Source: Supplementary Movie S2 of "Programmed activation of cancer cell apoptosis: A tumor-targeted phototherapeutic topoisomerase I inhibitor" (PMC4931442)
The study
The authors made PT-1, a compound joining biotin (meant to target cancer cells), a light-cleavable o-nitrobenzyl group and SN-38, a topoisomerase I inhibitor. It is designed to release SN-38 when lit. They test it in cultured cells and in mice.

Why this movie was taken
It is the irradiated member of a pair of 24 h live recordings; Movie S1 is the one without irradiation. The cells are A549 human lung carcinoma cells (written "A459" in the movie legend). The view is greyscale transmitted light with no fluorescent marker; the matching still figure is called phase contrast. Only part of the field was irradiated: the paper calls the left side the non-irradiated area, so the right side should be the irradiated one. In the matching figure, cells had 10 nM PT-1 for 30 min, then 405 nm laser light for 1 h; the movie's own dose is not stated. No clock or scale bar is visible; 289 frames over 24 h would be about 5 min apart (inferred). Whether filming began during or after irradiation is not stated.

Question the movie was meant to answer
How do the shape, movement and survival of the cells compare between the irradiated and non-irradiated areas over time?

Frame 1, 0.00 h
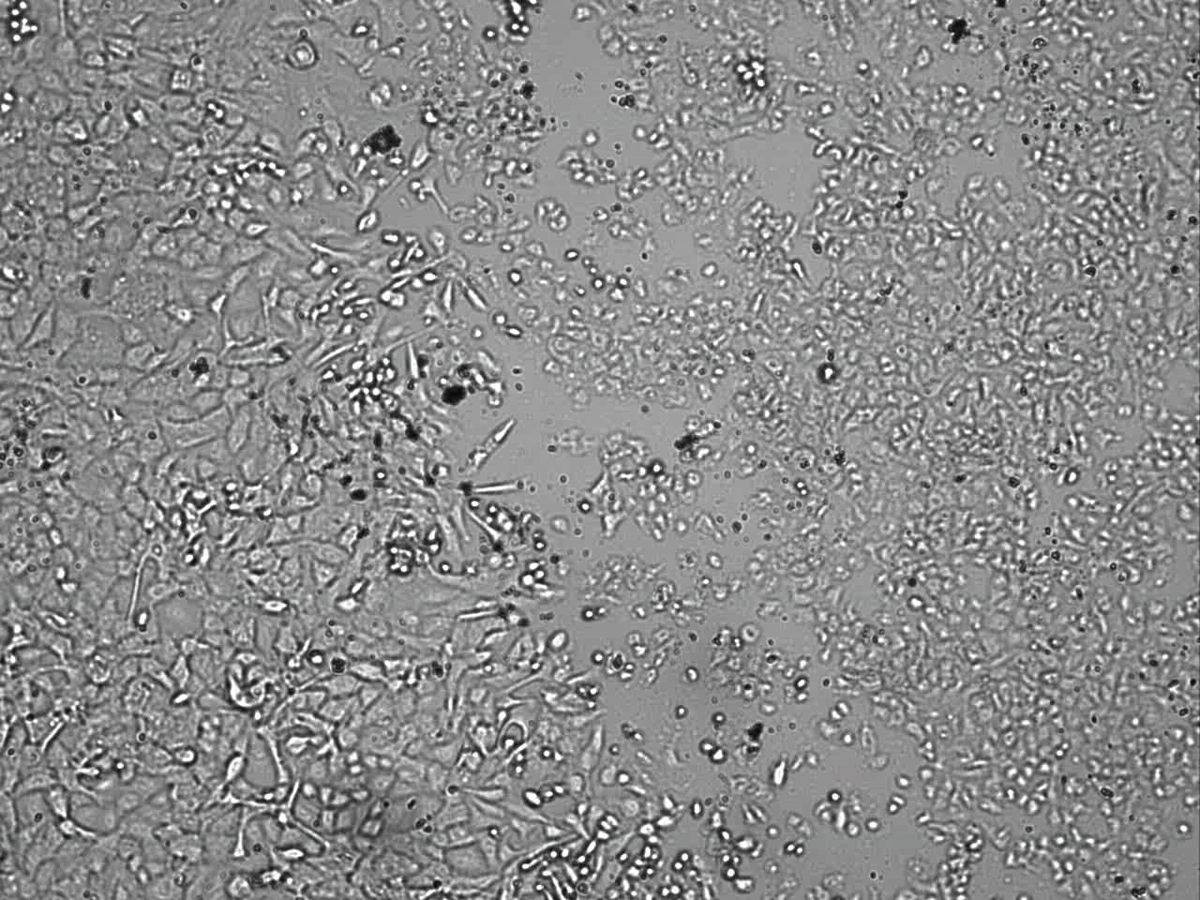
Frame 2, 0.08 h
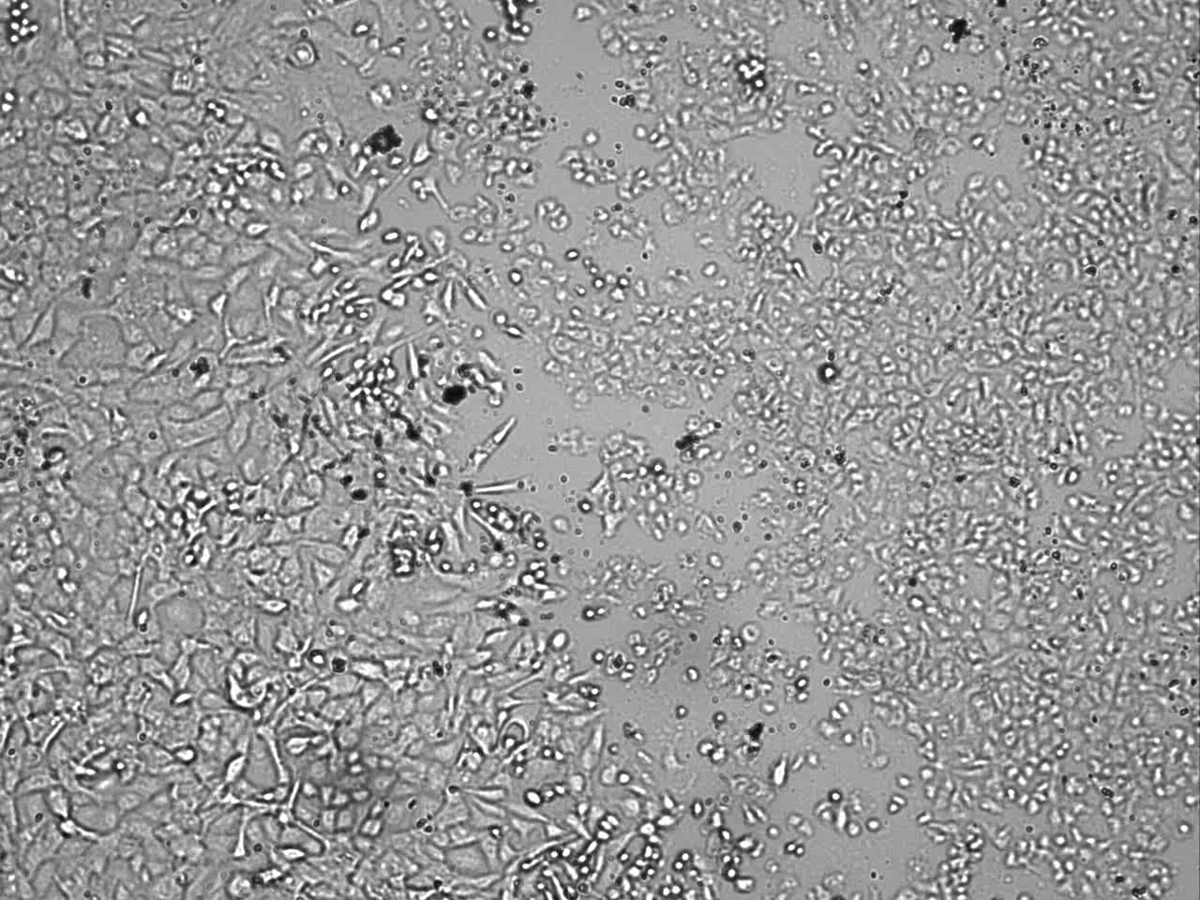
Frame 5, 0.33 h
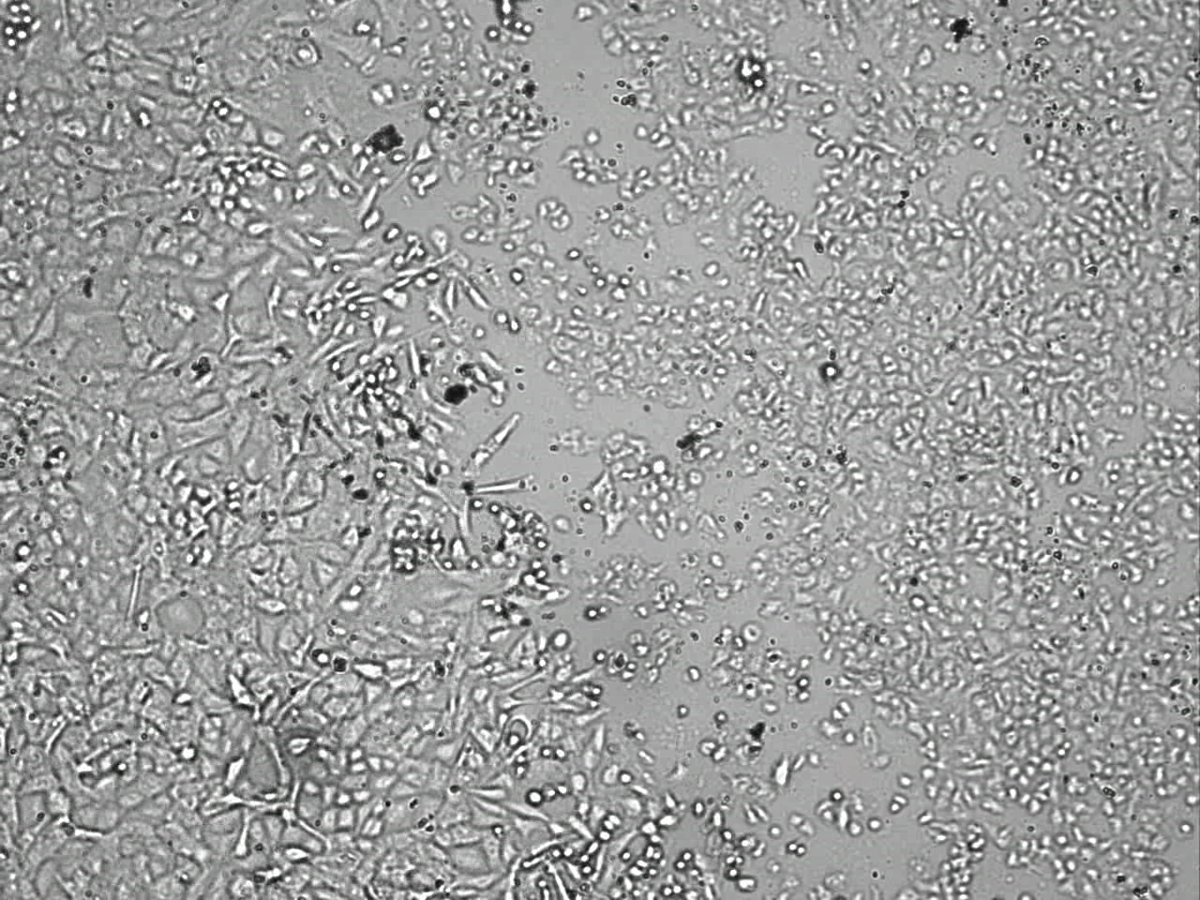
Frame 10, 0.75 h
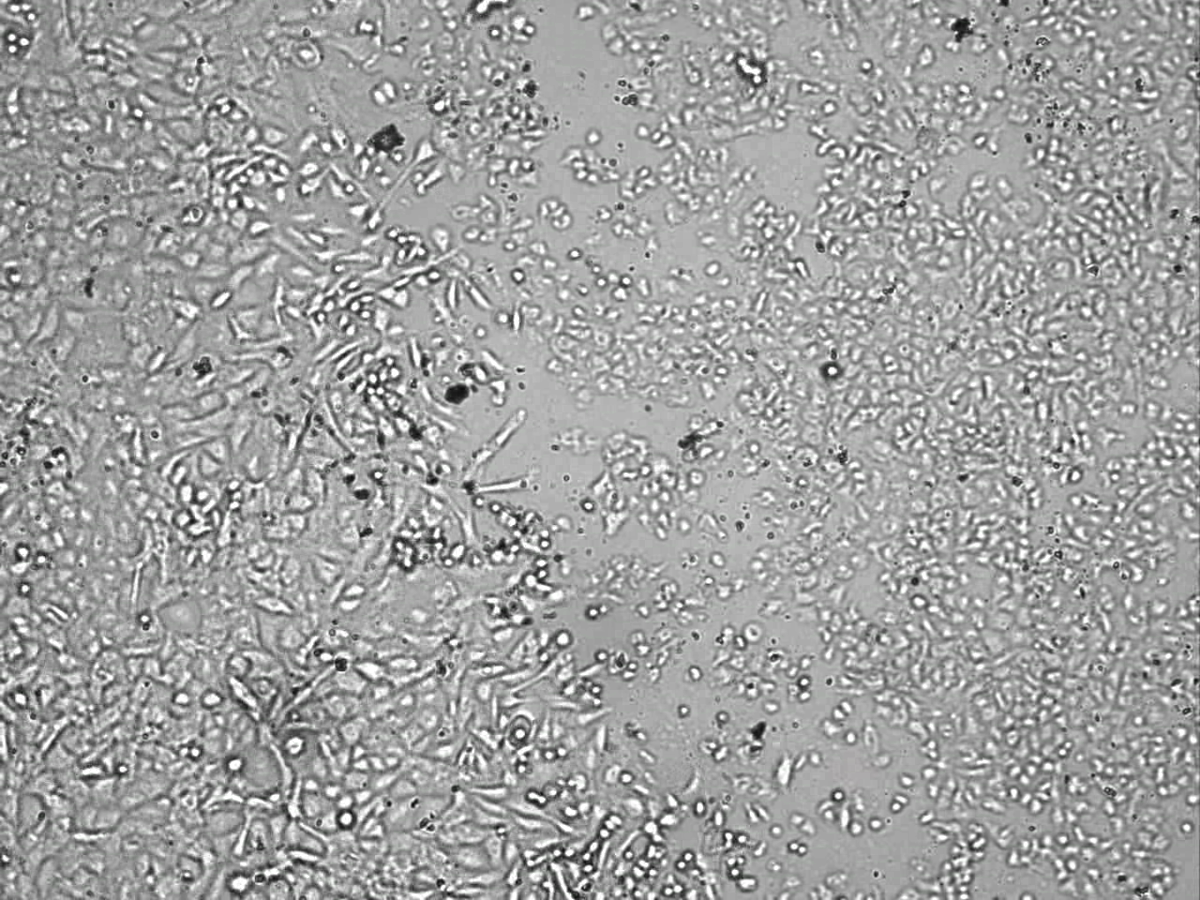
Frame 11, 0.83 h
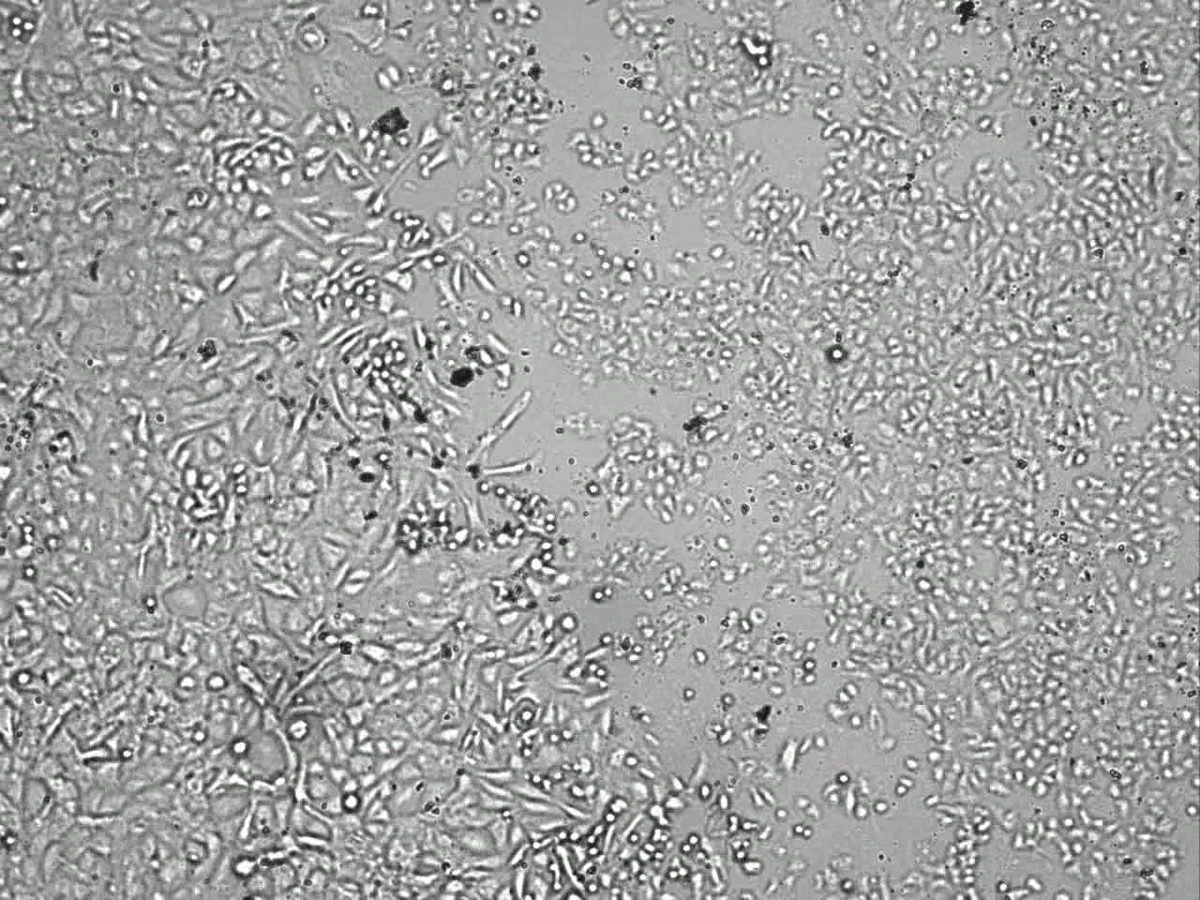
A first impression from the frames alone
Shrunken cells behave as if fixed in place: collapsed at the first frame, then still attached in the same pattern for 24 h. Seen: cells in this area are already small and separated at 0.00 h, and most keep the same arrangement to 24.00 h, with no general wave of blebbing, lysis or floating off (pattern correlation from the earlier notes about 0.87 between 1.08 h and 24 h). Established: SN-38 acts through replication-linked DNA breaks, so it usually kills over many hours, unevenly across the cell cycle, and often with blebbing and detachment. Inference: uniform, early, adherent collapse fits poorly with SN-38 acting alone. Fast photochemical or thermal injury that leaves corpses stuck down would fit better. If the dose were the nanomolar one in the matching figure, too little by-product might be present to do this, which points toward the light itself. The movie's dose and its start relative to irradiation are unknown.

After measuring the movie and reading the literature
Light-treated cancer cells stay stuck and motionless
In one film of a partly lit dish, 626 of 636 small, separate bodies deep in the presumed lit area keep the same place and pattern from hour 1 to hour 24, and they are already like this in the first frame; what killed them, and how fast, the film cannot show.

The cause was not tested. There is no light-only movie, no film before irradiation, no viability dye and no stated irradiance in the cell Methods I read, and the paper's light-only flow cytometry, nearly normal at 91.19% against 93.38%, goes against light alone.

What is seen is strong but limited to one movie. Deep in the presumed lit side, 626 of 636 small, separate bodies keep place and pattern from frame 13 to frame 289, against 57 of 645 in the unlit sheet and 51 of 636 in a misplaced null. In the unlit Movie S1 about 2 of 675 match with a larger patch. The same pattern is there in frame 1, after one 17 px field jump. Only 1 of 636 bodies fades below a quarter of its brightness and 4 below half, while 60 of 60 bodies erased as a check do. My first, larger-patch test would have missed loss, passing 56 of 60 erased bodies. A peak-position test keeps only 82%, so shapes drift slightly. 'Shrunken' is mainly a visual judgement. Video compression skips unchanged blocks, but fully refreshed frames every 12 frames agree. Fine blebbing would be missed.

The film opens after the event, so it cannot time the death. The authors report no movement and read it as apoptosis from released SN-38, with apoptotic cells after 1 h. SN-38 in two colon lines is slower: no viability loss at 18 h, apoptosis clear after 72 h. Cells lit at 405 nm elsewhere can become 'frozen', immobile and attached at once. I therefore infer quick injury at lighting, from light alone (35%) or with the compound (25%).

Evidence against light alone also includes lit A549 cells with two reference compounds, about 80-85% viable, and the dark-versus-lit PT-1 assays, where lit A549 viability is about 67% or 31%. None states whether its light dose matches the movie. The argument that nanomolar drug is too little is weak, since uptake could concentrate it (arithmetic), though Fig. 5a does not show strong uptake. Heat, earlier damage and SN-38 with a long delay remain open.

At least one body in the zone was alive: it spread from frame 64. It may have settled later; if it was irradiated, killing was not uniform.

In sum: a real observation, partly reported by the authors, and probably a new case of a known effect.

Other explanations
R1. Released SN-38 through topoisomerase I, finished before frame 1 (15%). For: the authors' reading; light plus PT-1 raises a FACS gate to 13.19% at 12 h, MTT falls to 31% at 24 h; dark PT-1 leaves near 100% viability (Fig. S21). Against: apoptotic cells stated at 1 h, too early for SN-38 timing in other lines; 13% is far from 626 of 636 inert, though bulk assays may include unlit cells. Would fit if filming began long after lighting; the delay is not given.
R2. Light plus compound photochemistry (25%, within the best explanation). The reader's 'nanomolar is too little' argument is weak: 10 nM in 2 mL is 20 pmol for about 2 million cells, at most several micromolar if all entered 2 pL cells (my arithmetic; volume assumed). Against: Fig. 5a fluorescence is barely different between 1, 10 and 100 nM, so strong uptake is not shown.
R3. Heating (10%): no temperature record; cannot be separated from light.
R4. Cells poorly attached or dead before irradiation (13%): no earlier frame. Against: same zone geometry in Fig. 2j,l.
R5. Codec freezing or stage artefact (<2%): keyframes agree, moving cells in same field.
R6. Alive but immobile cells: no viability dye in the movie; PI-positive cells in Fig. S24 at 24 h argue against, in another dish.

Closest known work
PMC4611486 (opened; Light-induced cell damage in live-cell super-resolution microscopy, 2015): nearest. Same: 405 nm, follow-up of 20-24 h, 'frozen' cells completely immobile and attached 'as if they would have been fixed by light'. Differs: known irradiance, U2OS/COS-7/HeLa, no prodrug, light shown as cause. Left as new: only a count (626 of 636 in one movie) of the same look in A549 cells in a photocaged-drug experiment, with cause inferred. PMC1368997 (opened) and PMC2362968 (opened): slow SN-38 killing in colon lines with continuous drug, no light. PMC6222813 (opened): nitrobenzyl-SN-38 in K562, 48 h IC50 3.0 nM for SN-38 and 25.9 nM for the 2-nitrobenzyl form; no light test in passages read. PMC8718804 (abstract only): blue light alters PC3 motility. PMC4931442 is the source paper.

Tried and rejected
Codec freezing: 88% unchanged pixels looked like an artefact, but refreshed keyframes agree. Low frame 1 to 13 correlation (0.07) was only a 17 px field jump. Large-patch matching as proof of no loss: rejected, since 56 of 60 erased bodies passed; replaced by the brightness test, which caught 60 of 60. Peak persistence of 82% as an 18% loss: not supported, since only 4 of 636 fell below half brightness, but peak shapes do change. Progressive shrinkage or debris shower: no trend (texture 2.59 to 2.54 px, specks 954 to 964). Lasting toxicity of the zone: one round body at about (835,350) spreads from frame 64 and extends processes until at least frame 121, and mobile cells cross bare plastic at about (780,130) in frames 121-289, against the idea of a uniformly and lastingly lethal surface; whether the first was an irradiated survivor or settled later is unknown, and a survivor would count against uniform killing. First script printed nothing; Movie S1 drift check in a check did not finish.

